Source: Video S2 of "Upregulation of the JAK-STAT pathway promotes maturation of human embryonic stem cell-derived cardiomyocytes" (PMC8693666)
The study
The authors derive heart muscle cells (cardiomyocytes) from human embryonic stem cells, which are usually fetal-like, and test whether treatment with the cytokine IFN-γ, which acts through JAK-STAT signalling, affects their maturation.

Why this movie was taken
It is one of a pair of representative recordings for assessing calcium handling. The cells carry GCaMP6s, a genetically encoded calcium indicator (green, brighter when calcium rises). The video title says spontaneously contracting ES03-derived cardiomyocytes in RPMI/B27 medium, but the text describes the pair as H7-derived. Whether this one is untreated or IFN-γ-treated is not stated. Single field of view; a red outline with a cross marks a measured region, and the plot below is for its intensity against time, with an axis from 0.26 to 10.0 s (188 frames, about 0.05 s apart if evenly spaced). No scale bar.

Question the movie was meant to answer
How does the calcium signal in these cells behave over time, and what is the shape and timing of any change in the outlined region?

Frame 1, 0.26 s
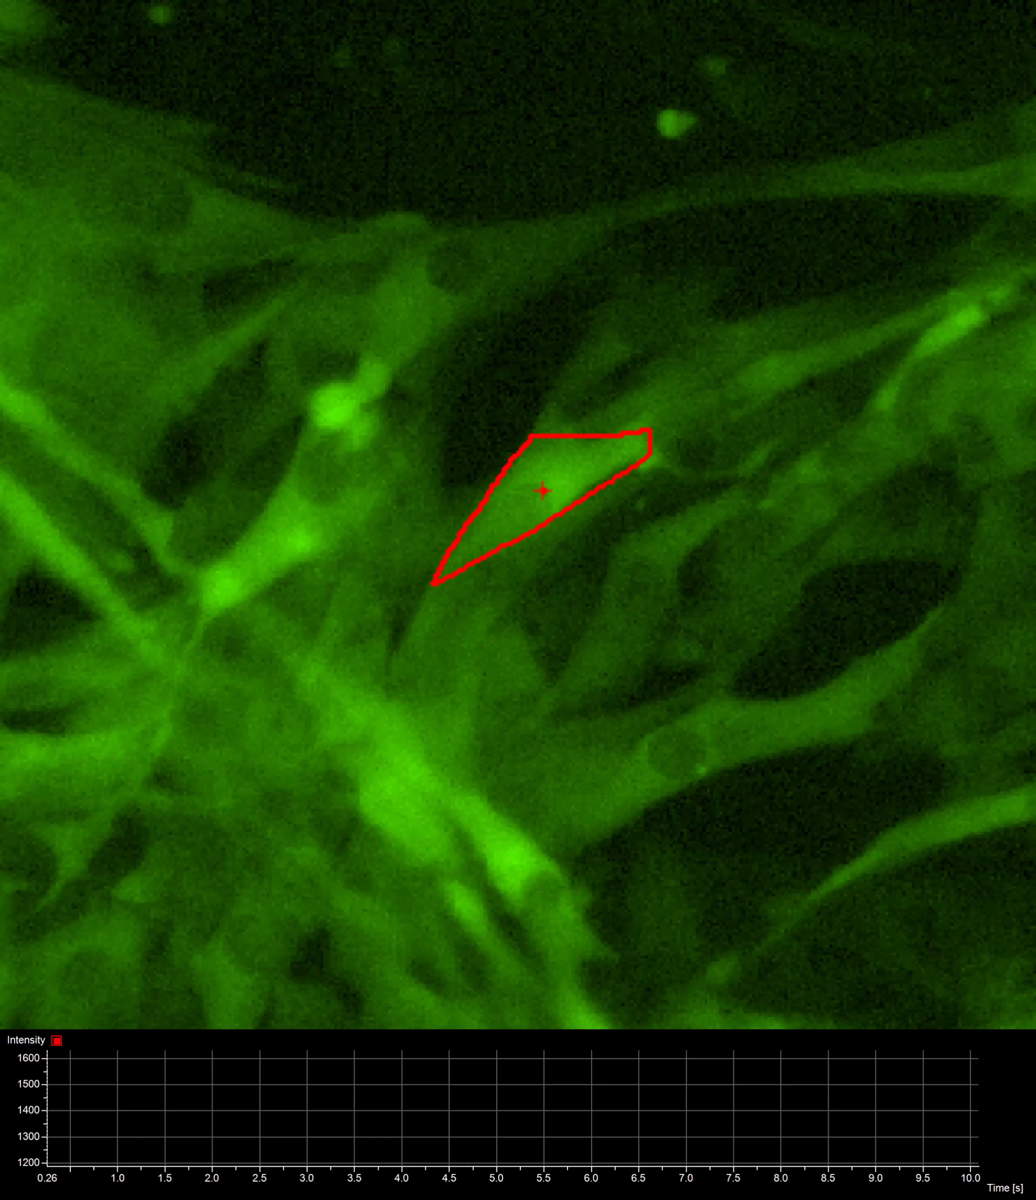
These are human embryonic stem cell-derived cardiomyocytes, joined in a loose, branching network that can pace itself. In such cells generally, spontaneous depolarisation opens L-type calcium channels, and the entering calcium triggers further release from the sarcoplasmic reticulum through ryanodine receptors. Calcium binds troponin and the myofilaments shorten. SERCA and the sodium-calcium exchanger then clear it, and gap junctions pass excitation to neighbours. Fetal-like cells tend to have sparse T-tubules and weaker reticulum release and uptake, so the rise and decay of each transient can report on maturation, the property IFN-γ is being tested for. This cell's treatment is not stated. GCaMP6s also binds and releases calcium slowly: in purified protein at 37 °C its signal takes about 350 ms to halve once calcium is removed (PMC5138832), so it will blunt fast kinetics.

At this moment the cells are spindle-shaped or spread and irregular, overlapping at their ends, with none of the brick-like form of adult ventricular myocytes. The indicator fills their cytoplasm and is weaker over several round nuclei, as expected for a sensor largely kept out of the nucleus. The outlined cell glows moderately. Brighter neighbours may simply express more sensor or be thicker, so they need not hold more calcium. With no trace yet plotted, one frame cannot separate diastole from part of a transient, so whether the network is resting or mid-beat stays open.

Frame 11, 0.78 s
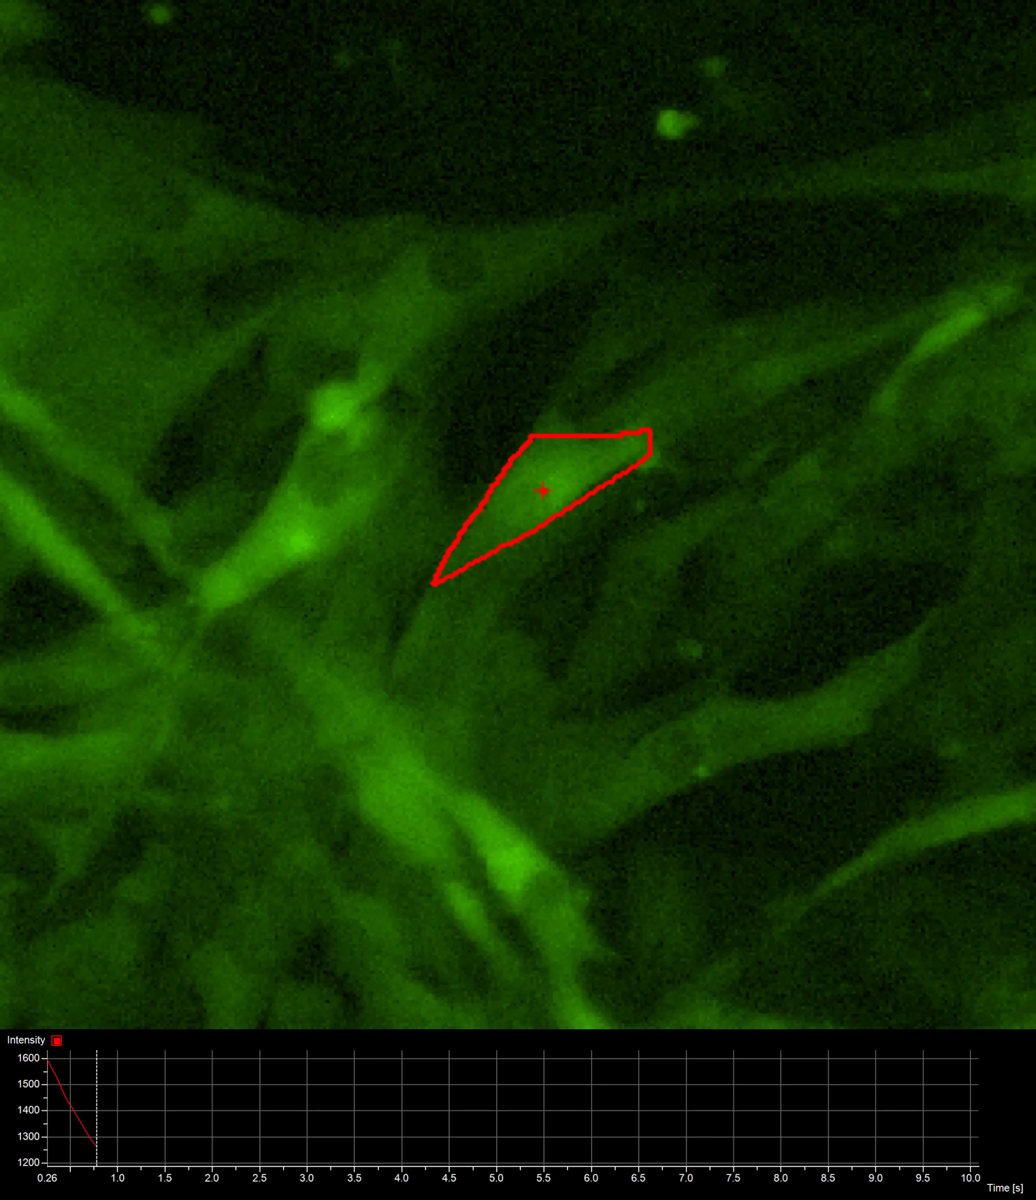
The cardiomyocytes are clearing calcium from their cytosol after a beat: the recording opens high on a transient whose upstroke was missed. In the outlined cell the GCaMP6s signal falls from about 1,590 to 1,260 in half a second, almost steadily and still heading down, so neither the peak nor the diastolic level is known yet.

Cells across the field dim over the same interval, while the isolated round body in the cell-free area barely changes, which argues against bleaching or a lamp drift. This suggests that the cells share one beat, probably through gap junctions, though the upstroke that would show the spread was missed. SERCA and the sodium-calcium exchanger are probably doing the clearing, but slow calcium release from GCaMP6s may stretch the decline. The cells drift back over a small distance and then lie nearly still, which fits the myofilaments finishing relaxation as calcium leaves troponin.

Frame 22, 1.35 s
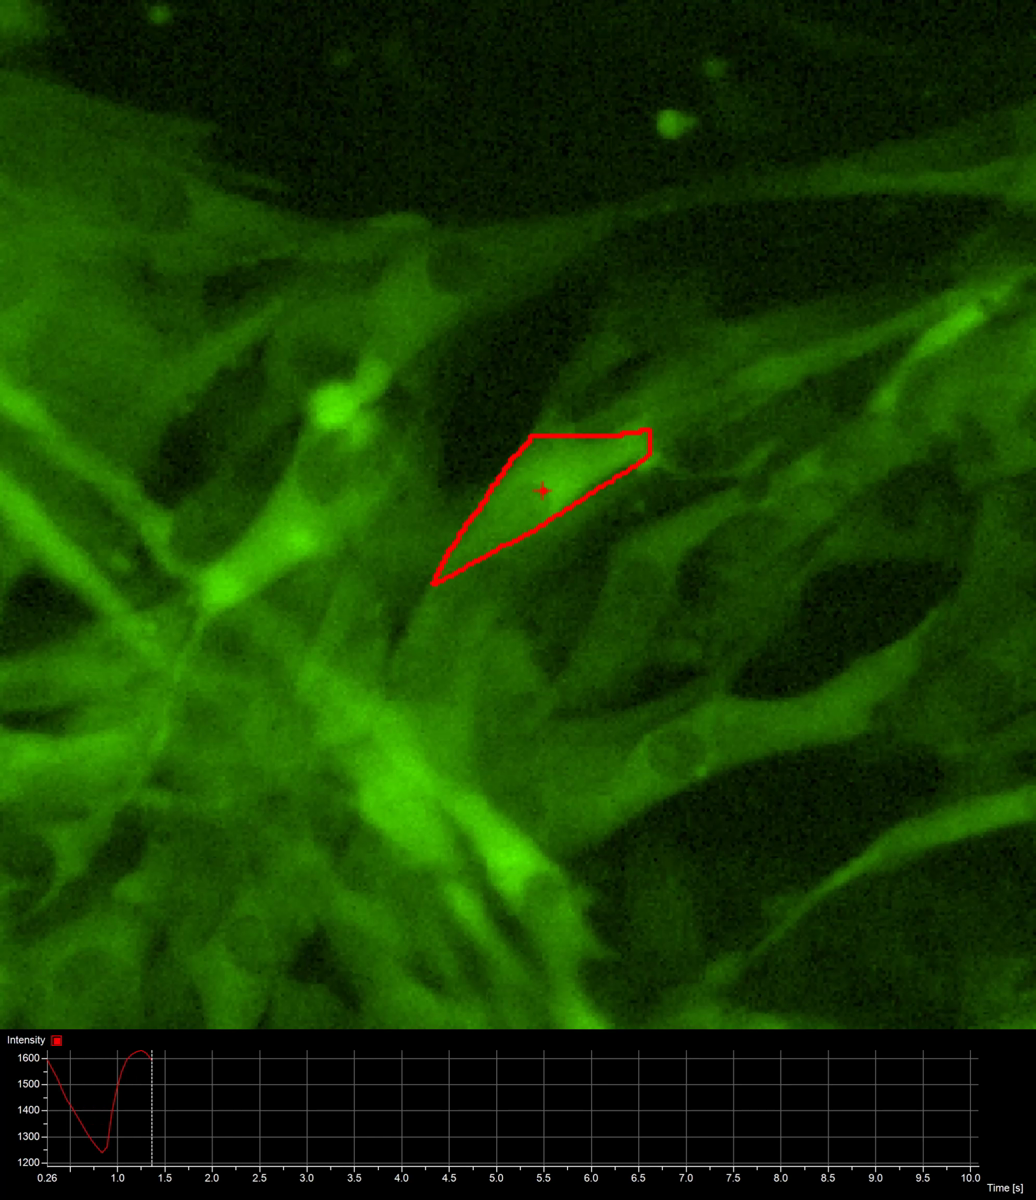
The cardiomyocytes fire a new beat: calcium floods the cytosol before the previous transient has levelled off. In the outlined cell the GCaMP6s signal bottoms near 1,240 at about 0.85 s, turns sharply, passes 1,500 by 1.0 s and rounds over near 1,630 at about 1.25 s before starting to fall. With no flat diastole, that minimum may lie above true resting calcium. The steep early rise fits channel opening plus reticulum release, though this signal cannot separate them; the rounded peak probably reflects clearance catching up with entry, blunted by the slow sensor.

Cells throughout the field brighten together between 0.89 and 0.99 s, with no wavefront resolved at this frame rate, while the isolated round body stays steady. This strengthens the case for electrical coupling. Thin processes and nuclear outlines sharpen as the upstroke begins, probably because contraction shifts cells into focus, so movement may contribute slightly to the intensity.

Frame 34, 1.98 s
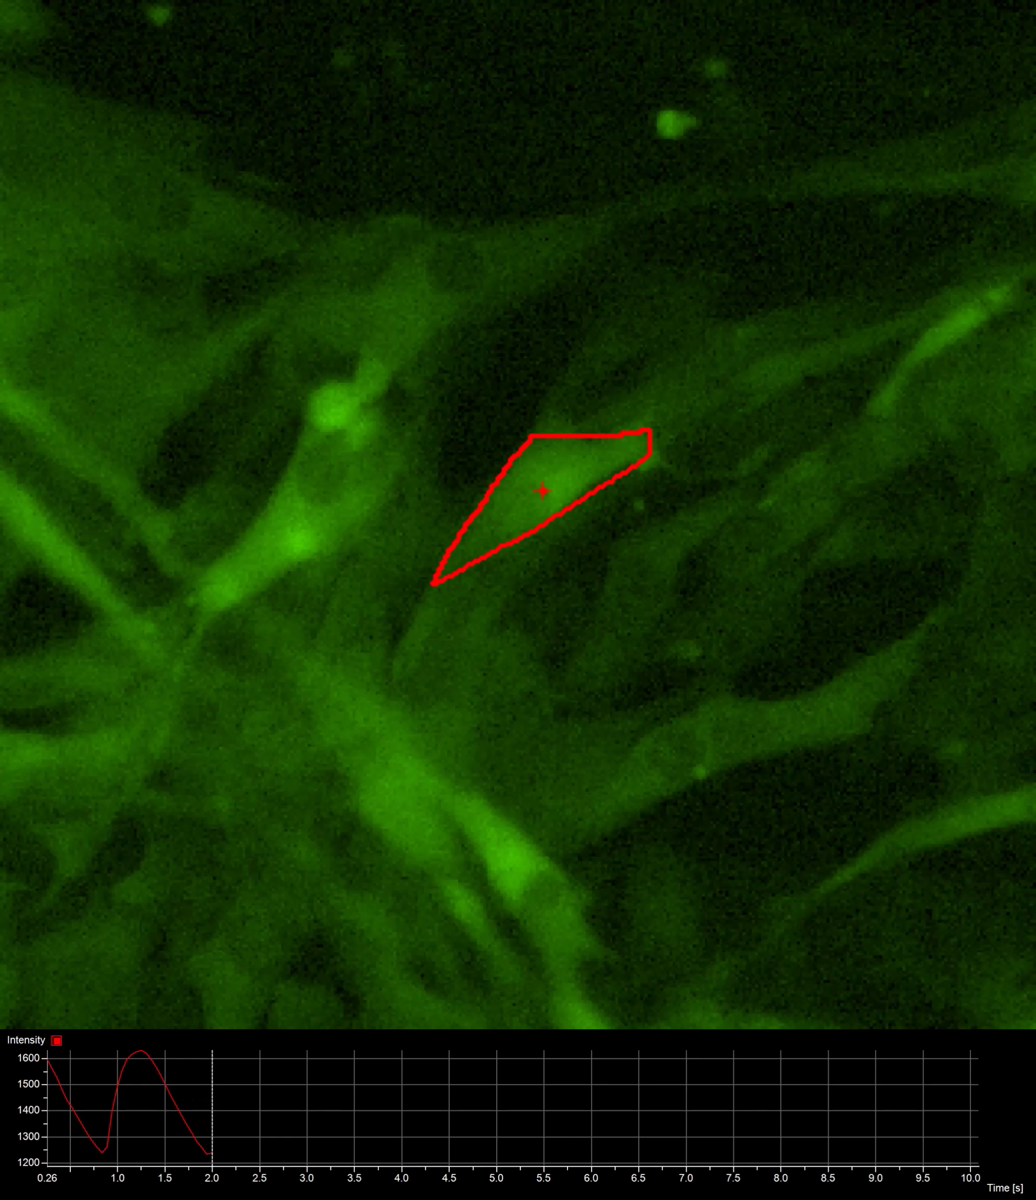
The cardiomyocytes clear calcium through the whole interval and reach the bottom of their second decline. In the outlined cell, the GCaMP6s signal falls from its peak near 1,630 to about 1,235 at 1.95 s, taking roughly 0.7 s against about 0.4 s for the rise. It levels only in the last few points, so a true resting level is still unproven. Because this trough nearly matches the one at 0.85 s, the cell probably removed about as much calcium as the beat brought in. The troughs lie 1.1 s apart, a rate near 55 beats per minute.

The fall is almost straight rather than exponential, perhaps because the slow sensor distorts SERCA and exchanger clearance, so it should not be read directly as pump speed. Neighbouring cells dim in step while the isolated round body stays steady. Thin processes and nuclear outlines blur again, consistent with cells relaxing out of focus as calcium leaves troponin.

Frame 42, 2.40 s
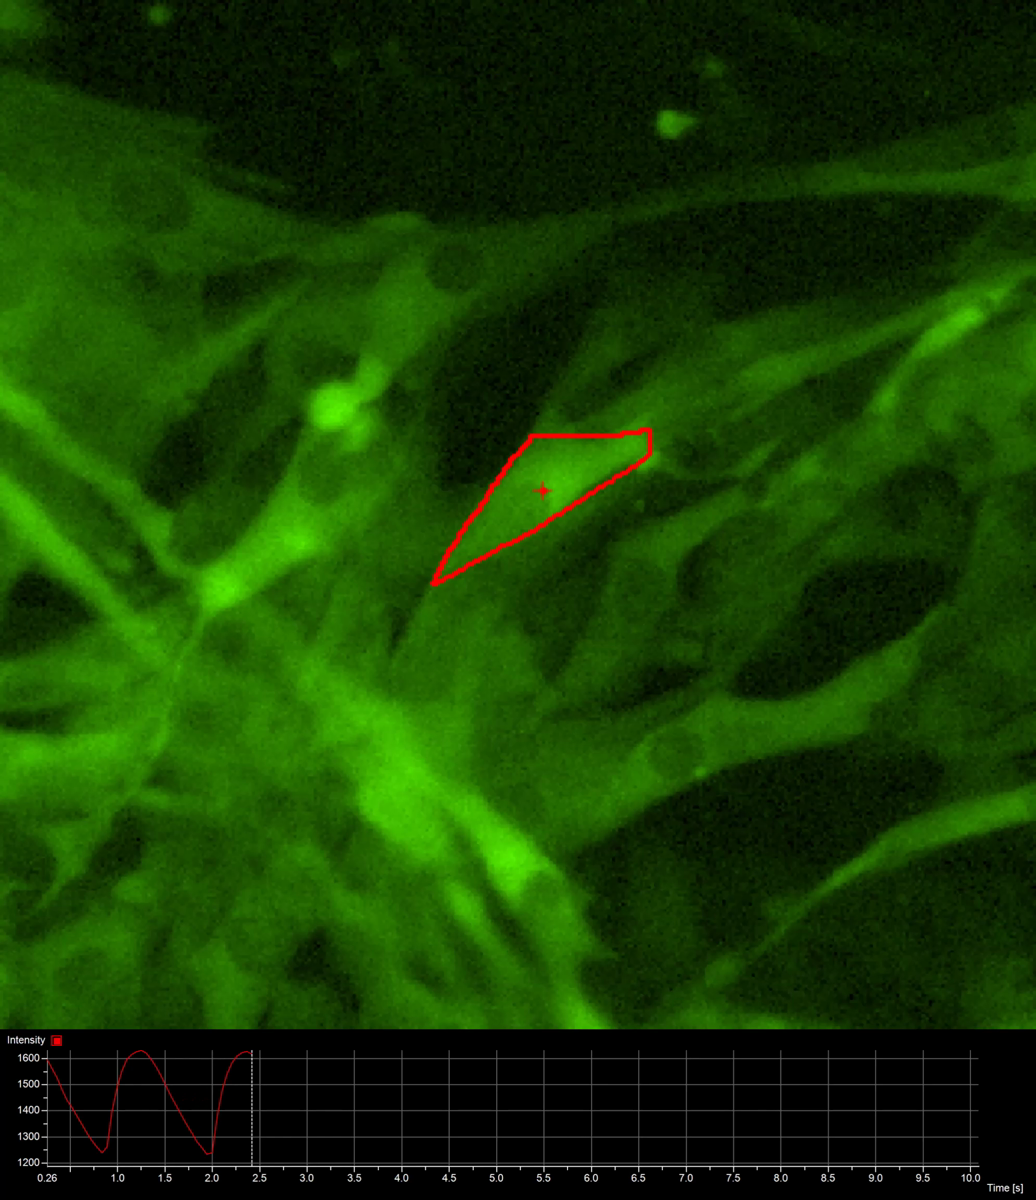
The cardiomyocytes fire their next beat on schedule and fill their cytosol with calcium again. In the outlined cell, the GCaMP6s signal leaves its trough near 1,235 at about 2.0 s, passes 1,500 by roughly 2.1 s and flattens near 1,625 by 2.35–2.4 s. Both peak height and the roughly 1.1 s interval match the previous beat, which points to a regular pacemaker and similar calcium release each time. The levelling seen at 1.95 s was only a brief turn before this upstroke, so true diastolic calcium remains unproven.

Neighbouring cells brighten together by 2.03 s, while the isolated round body stays steady. Thin processes already look sharp by then, well before the fluorescence peak. If this sharpening reflects shortening, myofilaments are responding while GCaMP6s is still catching up, so the sensor probably makes calcium appear to peak later than it does. Cells moving into focus may also add to the early rise.

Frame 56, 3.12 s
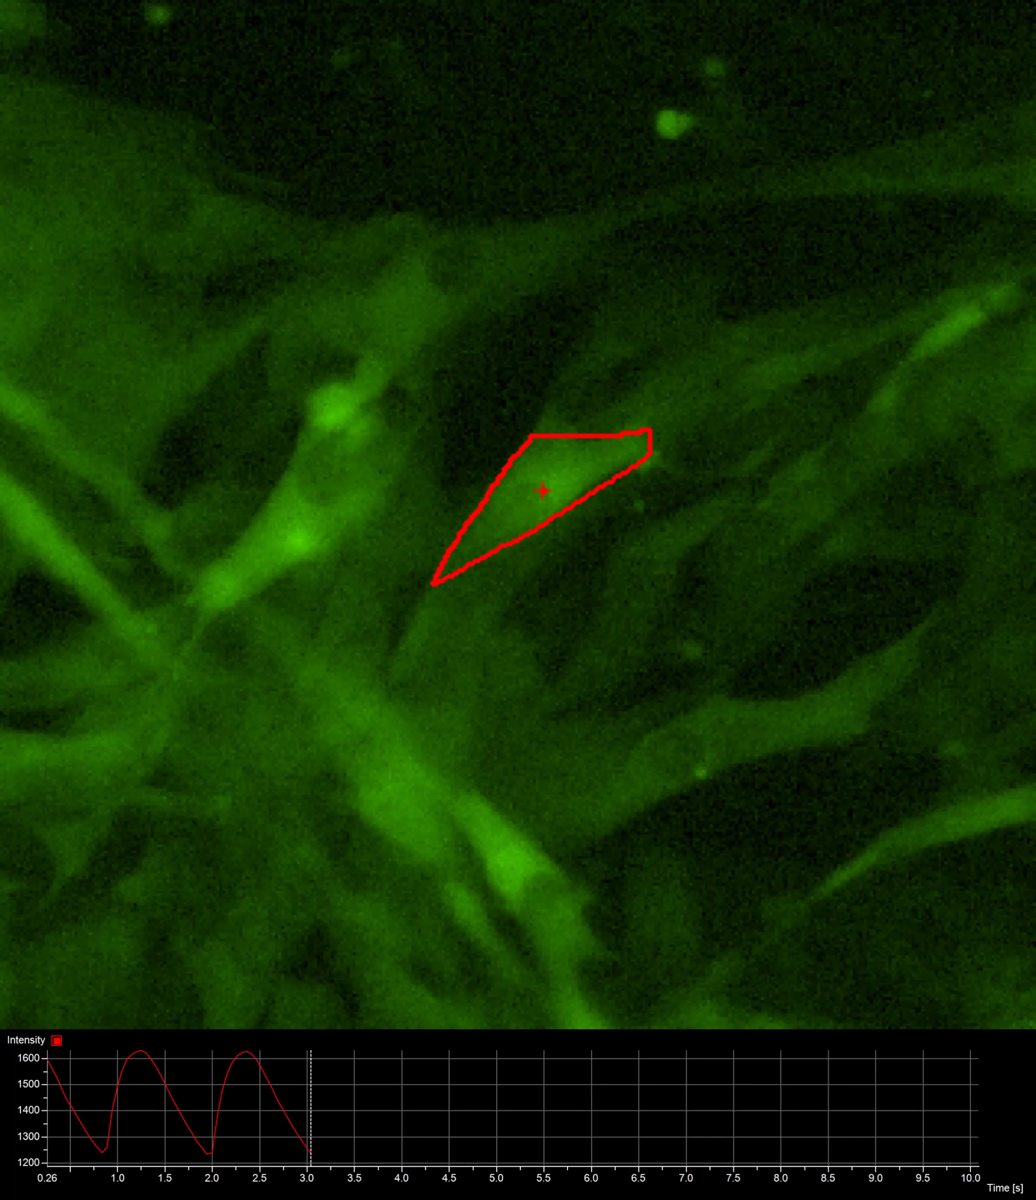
The cardiomyocytes clear calcium for a third time and come back to about the earlier trough level, still falling. In the outlined cell, GCaMP6s rounds over near 1,625 at about 2.35 s, then falls nearly straight to about 1,240 at the trace's end near 3.05 s. This roughly 0.7 s decline has reached the last two troughs without turning, so release and removal look roughly balanced, with no sign of calcium building up from beat to beat. The next upstroke has not begun. Two images are shown twice near 2.7 s, so the slight check in the fade there is not a calcium event.

The signal is only about a quarter below the peak. Some calcium may remain between beats, but slow unbinding from GCaMP6s and background light could also hold the floor up.

Neighbouring cells dim together while the isolated round body stays steady. The cells are already about halfway back to their resting positions at the fluorescence peak and lie still for the last 0.2-0.3 s while the signal keeps falling. The myofilaments are therefore probably letting go well before the sensor reports low calcium, which supports the sensor lag suggested earlier.

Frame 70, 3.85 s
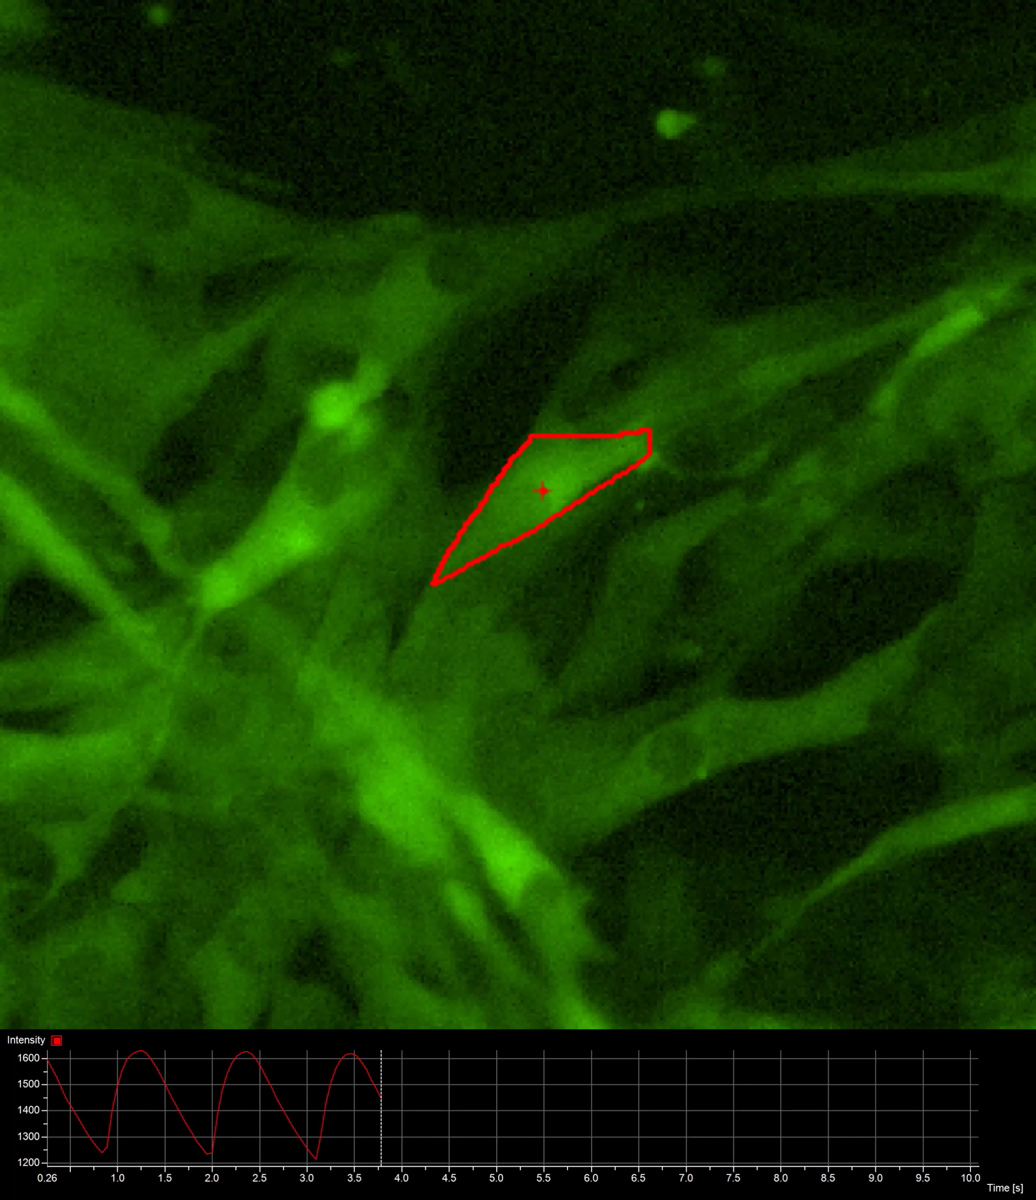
The cardiomyocytes fire another beat and are already partway through clearing it. In the outlined cell, GCaMP6s turns abruptly from about 1,220 at 3.1 s, peaks near 1,620 at about 3.45 s and falls to roughly 1,455 by the trace's end near 3.8 s. Peaks remain about 1.1 s apart, so pacing and release stay regular.

The signal kept falling to a trough about 20 units below the earlier ones. With no plateau before the upstroke, the next beat probably cuts short the sensor's decline, so none of these troughs is proven diastolic calcium. Movement or slight bleaching could also contribute to so small a drop, though the isolated round body does not dim.

Neighbouring cells again brighten together and now dim together. A thin process beside the cell cluster sharpens while its surroundings are still fairly dim, and the cells reach full displacement within about 0.1 s of the trough. They are about halfway back by the time fluorescence peaks. This fits myofilaments shortening, and starting to let go, before the slow sensor reaches its peak.

